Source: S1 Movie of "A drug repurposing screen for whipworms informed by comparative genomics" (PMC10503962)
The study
The authors test drugs approved for human use on adult Trichuris muris, the mouse whipworm, kept outside the host. An automated plate imaging system (INVAPP) films the worms, and an algorithm scores motility from changes in pixel variance.

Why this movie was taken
It shows example recordings from the motility assay. Adult worms were collected from infected mice and placed singly in wells of a 96-well plate, in RPMI-1640 medium with antibiotics at 37°C. They were filmed after 24 h with 1% DMSO alone (the solvent control) or with 100 µM astemizole or pimozide, also in 1% DMSO. Images are greyscale, with no fluorescent marker. Four wells are stacked vertically and labelled, from top to bottom: DMSO, DMSO, Astemizole, Pimozide. The methods give 200 frames at 100 ms intervals, about 20 s in all; the file has 200 frames. No clock or scale bar is seen in the frames supplied.

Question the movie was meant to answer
How does the movement of adult worms after 24 h in each drug compare with that of worms in DMSO alone?

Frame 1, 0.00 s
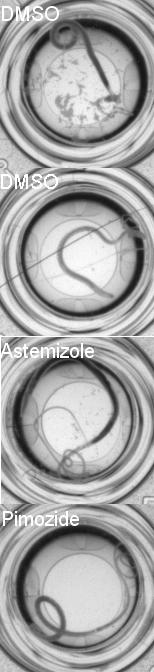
Each well holds one adult *Trichuris muris*, whose body has two very different parts. The thread-like anterior houses the stichosome, the column of gland cells around the oesophagus, and in the mouse it lies threaded through the caecal epithelium. The thicker posterior holds the intestine and reproductive organs and hangs free in the gut lumen. Both parts are clear in the astemizole and pimozide worms, where a fine, looped anterior joins a stouter posterior.

Nematodes have only longitudinal body-wall muscle, which bends the body by shortening one side against a pressurised body cavity and elastic cuticle. In better-studied nematodes, acetylcholine excites this muscle and GABA relaxes it. Movement therefore tests nerves, muscle and energy supply together, so lost motility alone would not identify a drug's target. In mammals, astemizole blocks histamine H1 receptors and hERG potassium channels, and pimozide blocks dopamine D2 receptors and some calcium channels; their whipworm targets may differ.

After 24 h, all four worms look intact. The second DMSO worm holds its posterior in alternating bends, the first has a tight coil, and the pimozide worm's posterior forms a loop. A bend may reflect active contraction or a fixed posture, so this frame cannot yet separate moving from paralysed worms.

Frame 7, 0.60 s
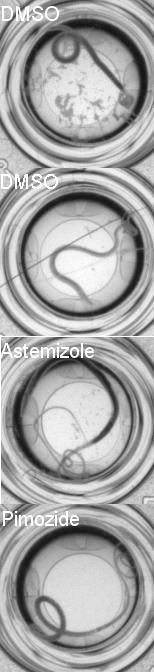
Both control worms are actively moving, so their nerves, muscle and energy supply still work after 24 h in 1% DMSO. In the second DMSO worm, bends travel along the thick posterior toward its free end, probably the tail. The main bend moves closer to that end, the opposite bend follows it away from the thin anterior, and the tail tip swings round steadily. A travelling bend requires muscle on one side to shorten while the opposite side lengthens, with the pattern passed along the body. In better-studied nematodes, excitatory motor neurons pair with GABA-driven relaxation of the opposing side; similar circuitry probably works here.

The first DMSO worm shifts its whole coil inward while its straighter section swings outward, keeping the coil tight. Active contraction therefore maintains or carries that coil, at least in part.

The astemizole and pimozide worms hold the same posture throughout. This fits inhibited movement, but 0.6 s could also be a pause.

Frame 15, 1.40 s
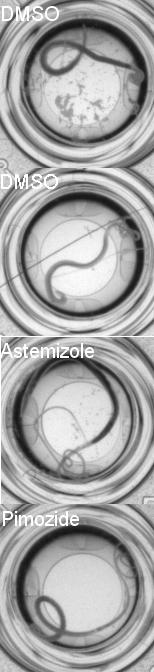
The control worms are reshaping their bodies within fractions of a second, so their muscle can both shorten and release quickly. In the second DMSO worm, the bend keeps travelling toward the tail while the last stretch first straightens and reaches the well edge. Between 1.1 and 1.3 s the tip then curls abruptly into a tight hook, on the same side as the main bend. Muscle on that inner side probably shortens strongly at the tip, either as the wave arrives or in response to touching the wall. Male whipworms have a curled tail, but this worm's sex is not clear here.

The first DMSO worm opens its tight coil into a wider loop while its free end sweeps across the top. The coil was therefore a passing posture, not a fixed contracture.

The astemizole and pimozide worms still hold their shapes, including pimozide's loop. Inhibited movement looks more likely, but 1.4 s cannot exclude a longer pause or separate flaccid from rigid paralysis.

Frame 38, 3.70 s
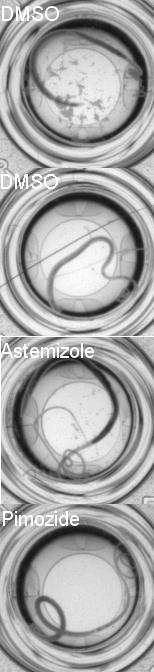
The second DMSO worm starts a new cycle of bending where its thin anterior meets the thick posterior. As the midbody bends flatten, a bend here sharpens into a hairpin by about 2.6 s. Its apex then shifts into thicker body and broadens, with an opposite bend following in the thinner part. This supports waves running toward the tail, probably as neighbouring motor neurons recruit muscle in turn. The thin anterior is also drawn out of its tangle, by its own muscle, by pull from the posterior, or both.

Meanwhile, the tail stays tightly curled until at least 3.3 s, so it can hold a contraction while the rest of the body undulates. By 3.7 s the curl is no longer visible, either released or hidden at the wall.

The first DMSO worm quickly unrolls into a broad arc by about 2.2 s, then moves much less. Controls therefore slow too, but the astemizole and pimozide worms show no bend starting or travelling, strengthening the case for inhibition.

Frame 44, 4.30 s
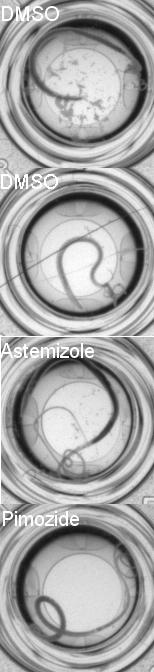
The second DMSO worm carries its wave further toward the tail, and the body behind the wave is pulled into a new shape. The hairpin relaxes into a broad arch as bending spreads into the thicker body, while the opposite bend near the thin anterior rounds up and follows it. Muscle along the arch's inner side is probably shortening in sequence while the outer side lengthens. The tail sweeps off the wall, fastest before about 3.9 s, and emerges almost straight and tapering. The earlier curl has therefore been released, not just hidden, so it was a reversible contraction and not a fixed male tail coil.

The tangled anterior shifts inward from the wall as the neighbouring bend tightens, which suggests it is partly towed, although its loops also rearrange and may be contracting themselves.

The first DMSO worm is slower but not still, as its free end gradually bends inward. The astemizole and pimozide worms show no detectable change in posture.

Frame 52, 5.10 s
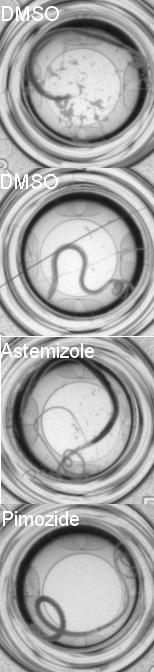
The second DMSO worm keeps its wave running: the arch narrows from about 4.6 s while the opposite bend behind it opens and moves out of the junction with the thin anterior into thicker body. Successive stretches of muscle are probably switching sides as the pattern passes tailward. The tail sweeps quickly until about 4.6 s, hesitates, then swings onward, its end now curving opposite to the arch. Drag on a passive tail should make the tip trail its swing, but here the tip leads, so muscle on the new side is probably contracting. The tail can therefore bend both ways.

As the junction straightens, the anterior tangle swings toward the side wall, draws out into a bundle, then gathers into a coil. Towing explains the swing; the coiling could be its own contraction or slack rewinding.

The first DMSO worm picks up speed after about 4.8 s, its free end curling and drawing back. Neither drug-treated worm starts a bend, even as both controls remain active.

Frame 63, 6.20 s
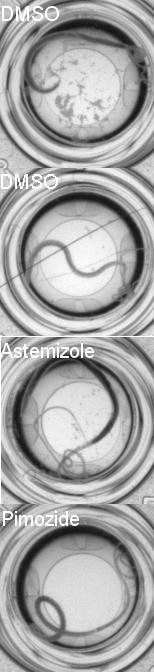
The second DMSO worm starts another bend where its thin anterior joins the thick posterior, before the preceding bends have finished passing tailward. From about 5.5 s this bend rounds up beside the anterior tangle. The opposite bend ahead of it opens and moves further into the thicker body, and the arch also advances toward the tail. Bending again begins near the junction, which suggests that a rhythm-generating region lies there or further forward. As the new bend forms, the tangle is carried along the wall, more compact and probably pushed by the body behind it. The tail reaches the wall by about 5.6 s and slides along it without the earlier abrupt hook, so wall contact alone does not reliably trigger curling.

The first DMSO worm's free end curls into a hook, quickest before about 5.5 s and then tightening more slowly, so it can re-form the kind of coil it had released.

The astemizole and pimozide worms show no posture change while one control begins another bending cycle, making an ordinary pause less likely.

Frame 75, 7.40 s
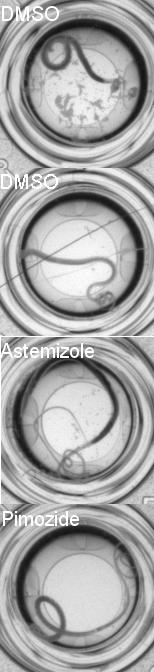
The second DMSO worm repeats the sequence seen near 2.6 s, about 4 to 5 s earlier, suggesting a roughly rhythmic motor programme. The older arch runs into the tail, and between about 6.4 and 6.6 s the tip turns off the wall and hooks toward the arch's inner side, as it did near 1.2 s. The tail curl therefore recurs as a wave arrives, and to the same side of the body. The midbody straightens by about 7.2 s, while the bend near the thin anterior first sharpens, then broadens as it takes in thicker body. A new opposite bend rounds up behind it, so muscle on alternating sides is probably being recruited again from the junction tailward. The anterior tangle stays near the wall but loosens into visible loops.

The first DMSO worm changes slowly until about 6.8 s, then rapidly closes its hook into a tight coil. Its straighter section swings inward and bends oppositely near the anterior, drawing the bunched anterior off the wall. Strong one-sided contraction can therefore rebuild the coil it had released.

The astemizole and pimozide worms remain unchanged through roughly one full control cycle, making sustained inhibition more likely than a pause between bends.

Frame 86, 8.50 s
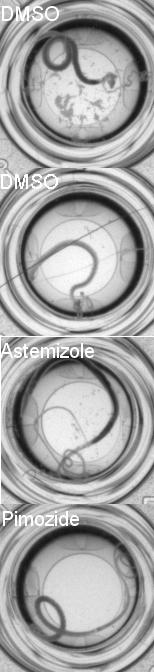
The second DMSO worm passes its main bend from the region near the thin anterior into thicker body, in two phases. Until about 8.0 s the bend changes slowly while the shallow opposite curve ahead of it flattens. It then spreads quickly into a broad arch, and the tail end slides along the wall. This fits a tailward wave in which muscle on the arch's inner side shortens as the outer side releases. The tight bend behind it holds until about 8.1 s, then opens as the arch grows. The anterior tangle is carried to the wall, and thin loops spread from it, through towing, release of slack or its own contraction.

The first DMSO worm closes its coil into a ring pressed against its straighter section. Its anterior also separates into a bunch near the body and thin loops nearer the wall, so the anterior rearranges while the coil persists.

The astemizole and pimozide worms show no posture change, even in their thin anteriors, so the inhibition does not appear confined to the posterior.

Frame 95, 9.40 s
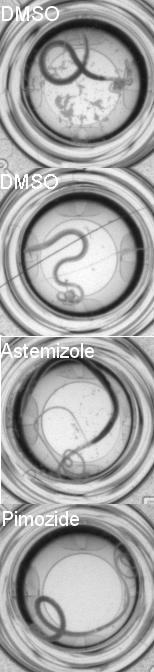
The second DMSO worm now carries three alternating bends along its thick body, so the opposing muscle sheets are active at several levels at once. The arch tightens as it moves tailward, and the opposite bend behind it rounds out and recruits thicker body. By about 9.4 s a new bend, on the arch's side, has formed at the junction with the thin anterior, again supporting a rhythm that begins there or further forward. The tail lags along the wall, then swings quickly after about 9.2 s. The anterior tangle is drawn inward and gathers into compact loops under the new bend, probably carried by it.

The first DMSO worm partly unwinds from the tail end: its ring widens while the tail tip sweeps across the body to the other side. The inner-side muscle is probably releasing in sequence, so this coil too is reversible.

The astemizole and pimozide worms show no bend or tail movement.

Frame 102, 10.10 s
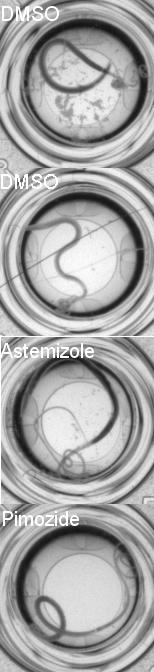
The first DMSO worm releases most of its coil, with muscle on the inner side relaxing or the opposite side shortening along much of the posterior. The ring opens into a broad arc, quickly until about 9.8 s and then more slowly, as the tail end slides toward the anterior and still crosses the body. The curve near the anterior also straightens, so the change involves more than the tail. Its bunched anterior draws into a compact knot, through its own contraction or pull from the moving body.

The second DMSO worm carries all three bends tailward together. The leading arch narrows as its apex advances, the opposite bend opens and follows, and the newest bend grows out of the junction into thicker body. This supports continuous recruitment from the junction. The tail swings along the wall, while the anterior tangle is pressed to the opposite wall, probably pushed by the lengthening bend.

The astemizole and pimozide worms show no posture change in either body region, consistent with sustained inhibition.

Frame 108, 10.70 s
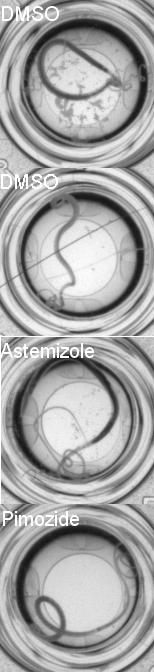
The second DMSO worm's bending wave reaches the tail and ends in a tight curl. The leading arch shortens as it runs into the last part of the body, and between about 10.4 and 10.7 s the tip leaves the wall, hooks toward the arch's inner side and rolls into a coil. Muscle on that side is probably contracting strongly as the wave arrives. The tip hooked in the same way near 1.2 and 6.5 s, so each wave on this side of the body has so far ended in a curl, while the opposite bends reach the tail with little or no curl. The curl is therefore probably a regular, one-sided end to the wave. Behind it, the opposite bend broadens and moves tailward, while the newest bend sharpens into a kink near the junction. The anterior tangle shifts along the wall and loosens into loops.

The first DMSO worm opens its arc slightly and slowly as its tail end draws back to the anterior knot, whose thin loops spread apart.

The astemizole and pimozide worms still start no bend, even at the tail.

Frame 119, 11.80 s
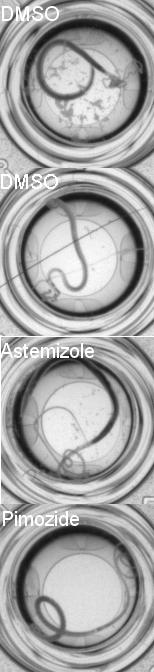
The second DMSO worm repeats its hairpin stage a third time, after about 2.6 and 7.2 s, which strengthens the case for a motor rhythm with a period of 4 to 5 s. The kink near the junction sharpens until about 11.2 s, then opens quickly into a broad U as thicker body is recruited, while the midbody ahead of it straightens. An opposite bend rounds up behind it in thinner body, and the thin anterior beyond folds into angular turns, through its own contraction, compression or both. The tail curl stays visible at the wall until about 11.4 s, outlasting the wave that produced it, but is no longer distinct by about 11.7 s, so it has either been released or is hidden at the wall.

The first DMSO worm begins coiling again. Its tail end withdraws from the anterior knot, slowly at first and faster after about 11.2 s, then curves in toward the straighter section, so muscle on the inner side is probably shortening again.

The astemizole and pimozide worms remain motionless through this third control cycle, consistent with lasting inhibition.

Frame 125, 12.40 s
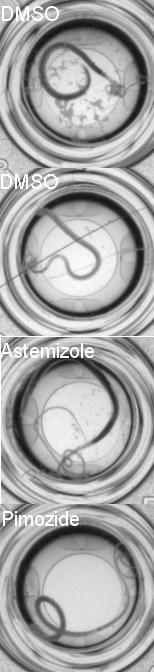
The second DMSO worm again spreads its main bend from the junction region into thicker body, with the whole posterior reorienting as it does so. The U opens into a broad, asymmetric arch whose apex advances tailward, while the opposite bend behind it widens and follows. By 12.4 s a third, shallow bend on the arch's side appears where the thin anterior leaves its tangle, so a new bend again arises at the front before older ones have run out. The straight stretch toward the tail swings round and slides along the wall, with the largest step after 12.3 s. The tangle is carried along the wall and compacted, probably pushed by the changing bends.

The first DMSO worm tightens its coil, slowly until about 12.2 s and then faster as its tail end pulls inward. Its straighter section curves the opposite way near the anterior knot, which shifts with it, as during the coiling near 7 s. This worm therefore probably alternates coiling and uncoiling, over a longer cycle than its neighbour's waves.

The astemizole and pimozide worms show no posture change.

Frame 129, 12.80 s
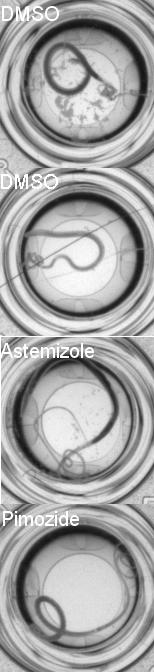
The first DMSO worm closes its coil into a complete ring, probably because the inner-side muscle is shortening along much of the posterior. The ring narrows as its tail end meets the straighter section by about 12.6 s, then curls on into the ring, so contact does not stop the contraction. The ring still encloses roughly four times the area of the coil held near 7.6 s, so it is well short of that earlier tightness. The anterior knot is drawn inward, with a thin strand trailing toward the wall; the posterior probably tows it.

The second DMSO worm moves its arch tailward and tightens it into a rounded U, with the opposite bend following. The tail stretch swings along the wall, fastest before about 12.7 s, and the anterior tangle loosens into loops.

The astemizole and pimozide worms remain motionless in both body regions.

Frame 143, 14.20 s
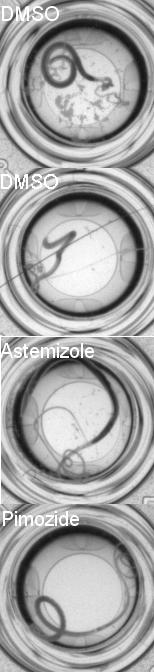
The second DMSO worm folds its whole posterior into a narrow loop, which then tilts out of the focal plane as the tail curls again. Its tail stretch sweeps from the wall to the anterior tangle by about 13.3 s, bringing the two ends together. Shape then changes more slowly as the tail slides free and a new bend grows from the thin anterior. Between 14.0 and 14.3 s the rounded arch appears to collapse into a tight hairpin, while the visible length of the posterior falls by about 40% and the body looks darker at the fold. Body-wall muscle is unlikely to shorten the whole worm that much in 0.3 s, so the loop is probably turning edge-on, perhaps by twisting. The tail end's apparent hook in the opposite direction may come from that tilt, and cannot show which muscle is contracting. This comes about 4 s after the tail curl near 10.5 s, so it is probably the same end-of-wave curl, made away from the wall.

The first DMSO worm winds its ring into a smaller coil of more than one turn, the tail end travelling inside it. Its anterior knot loosens into thin loops, then partly separates.

The astemizole and pimozide worms remain motionless.

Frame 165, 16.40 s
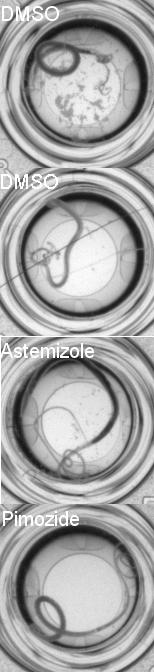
The second DMSO worm brings its posterior back into the focal plane and starts its next bending cycle on time. By 14.9 to 15.1 s the tilted fold resolves into a last bend near the tail with a small hook at the tip, curled toward that bend's inner side, while the body behind it straightens. This is the same side as the earlier tail curls, near 1.2, 6.5 and 10.5 s. It forms away from the side wall, so wall contact is not required for the curl. The tail then swings to the wall, and the hook is no longer distinct by about 15.7 s. A kink near the junction, sharp at 15.3 s, rounds into a U in thicker body by 16.4 s, about 4 s after the last such cycle. The tilt therefore did not reset the rhythm.

The first DMSO worm tightens its coil until about 14.9 s, then holds it for nearly a second. Its thin anterior keeps folding and extending meanwhile, so anterior muscle is probably contracting itself, not merely being towed. The tail tip then slips out by 16.0 s and the ring widens, showing release again.

The astemizole and pimozide worms keep their postures in both body regions.

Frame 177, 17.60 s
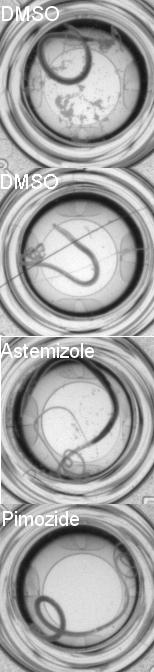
The second DMSO worm passes its main bend through the thicker body again, so opposing muscle sheets are still recruited in order late in the recording. The U widens as its apex moves tailward, while the opposite bend ahead of it flattens by about 17.0 s, probably as muscle on that side releases. A shallow opposite curve follows near the thin anterior by 17.6 s. The tail slides along the wall, then leaves it after about 17.2 s and swings inward without hooking.

The first DMSO worm keeps relaxing its coil: the ring widens steadily and the tail end crosses the straighter section by 17.4 s. Its thin anterior strand folds back to the knot by about 17.2 s. Uncoiling began near 1, 9 and 16 s, so its cycle of about 7 to 8 s is longer than its neighbour's.

The pimozide worm is not completely still. Its body creeps by roughly one-twentieth of its width, in both thick and thin parts, while the well edge and the astemizole worm stay in place. The loop and the rest of the body do not shift equally, so the shape changes slightly. Weak residual contraction could cause this, as could slow elastic settling or flow in the medium. No bend starts or travels, so the strong inhibition stands.

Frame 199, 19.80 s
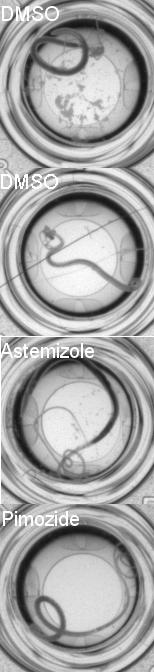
The second DMSO worm runs another wave into its tail and starts a fifth cycle, so its motor rhythm lasts throughout the recording. As the U moves tailward, the tail swings toward the opposite wall by 18.3 s, then the tip rolls toward the bend's inner side by 18.7 s and stays curled. This is the fifth curl, on the same side as the others. As the midbody flattens, a new bend sharpens near the junction from about 19.1 s and the anterior tangle comes off the wall, probably towed.

The first DMSO worm widens its ring until about 18.5 s, then quickly recoils as its tail end turns inward and its anterior knot is drawn from the wall. Its rapid closures, near 7, 12.5 and 19 s, are recurrent but irregular.

The pimozide worm drifts part of the way back to its earlier position by about 19 s, and made a still smaller shift near 3 to 5 s. Whether this is faint muscle activity or passive movement is unclear. The astemizole worm shows no detectable movement in about 20 s. Neither makes a bend, while both controls bend repeatedly. Both drugs therefore appear to abolish bending here, but one worm each, without a recovery test, cannot separate paralysis from death or identify a target.

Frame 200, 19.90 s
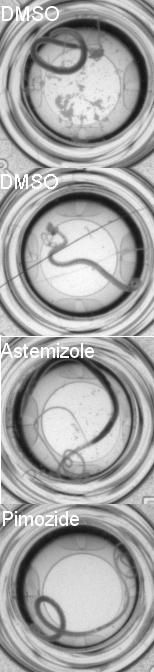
The second DMSO worm is still driving its newest cycle as the recording ends. In this 0.1 s the bends near the junction edge slightly tailward, while the straighter stretch toward the tail barely changes, so activity is concentrated at the front, where earlier cycles also began. The thin anterior changes most. Its dense bunch moves away from the adjoining bend, and the single open loop beside it breaks up into smaller loops. These loops change shape more than the neighbouring thick body moves, so simple towing is not enough to explain them. Anterior muscle is probably contracting locally, although slack springing free could look the same.

The first DMSO worm keeps its ring with little change over so short a step. The astemizole and pimozide worms hold the same postures to the last frame, so the contrast with both controls lasts throughout, and the limits on interpreting it stay the same.

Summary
Each well holds one adult whipworm, whose longitudinal body-wall muscle bends the body against a pressurised cavity and elastic cuticle. The second DMSO worm sends alternating bends tailward, probably by recruiting opposing muscle in sequence, with a period of about 4.2 s. Bends repeatedly sharpen near the junction of the thin anterior and thick posterior, at about 2.6, 7.2, 11.2 and 15.3 s and again from 19.1 s, then spread into thicker body. Its tail curls as each wave on one side arrives, near 1.2, 6.5, 10.5, 14 to 15 and 18.5 s. Near 14.2 s the posterior tilts out of the focal plane, and the rhythm continues.

The first DMSO worm alternates coiling and release, over about 7 to 8 s. It opens from a tight coil by 2.2 s, rewinds near 7 s, opens again by 10.1 s, closes a ring by 12.8 s, releases from about 16 s and recoils near 19 s. Nerve, muscle and energy supply therefore still support movement after 24 h in 1% DMSO. The astemizole and pimozide worms keep their postures from 0 to 19.9 s. The pimozide worm creeps by roughly one-twentieth of its body width near 16 to 18 s, then partly returns.

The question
Both DMSO worms move vigorously, while neither treated worm makes a bend. Comparing 0.00, 5.10, 10.10, 12.80 and 19.90 s shows this: both controls change shape repeatedly, but each treated worm keeps the same loops and curves. Lack of bending through more than four control cycles makes an ordinary short pause unlikely. The astemizole worm shows no detectable movement. The pimozide worm's tiny shift would probably count for little in a motility score built on thresholded pixel variance [PMC5734697].

The movie answers clearly for these four worms, but only partly for the drugs in general. It shows one worm per drug, at one dose and time, with no pre-treatment recording. It cannot distinguish paralysis from death, rank the drugs or identify their targets; slower movements could also be missed.

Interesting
First, the second DMSO worm's bends begin near the body junction about every 4 s, and each wave on one side ends in a tail curl while the opposite waves do not. I am confident of the repetition and the one-sidedness. A rhythm generator may lie at the junction or further forward, but in *C. elegans* several body sections can generate rhythm independently [PMC5780042], so I am unsure of the source. Males of a related *Trichuris* have a ventrally curved tail [PMC10473508], so the curl could reflect ventral tail muscle in a male. Sexing the worm, and cutting or locally cooling different regions with curvature tracking, would test these ideas.

Second, the first DMSO worm's thin anterior folds and extends while its coil holds near 15 s. Anterior muscle may be controlled partly independently, perhaps helping the worm move within epithelium. I am moderately confident of local contraction; elastic recoil remains possible. Imaging isolated anteriors or recording muscle activity would test this.

Third, the treated worms keep curved postures, including pimozide's loop. This could mean rigid paralysis, flaccid muscle resting in place, or death. Pimozide's slow shift changes its shape slightly, so faint muscle activity is possible, but elastic settling or flow in the medium could do the same. I am sure of the held shapes and of the shift, but not the causes. Longer filming, gentle stretching, acetylcholine-receptor agonists, ATP or viability assays and drug washout would help separate these.

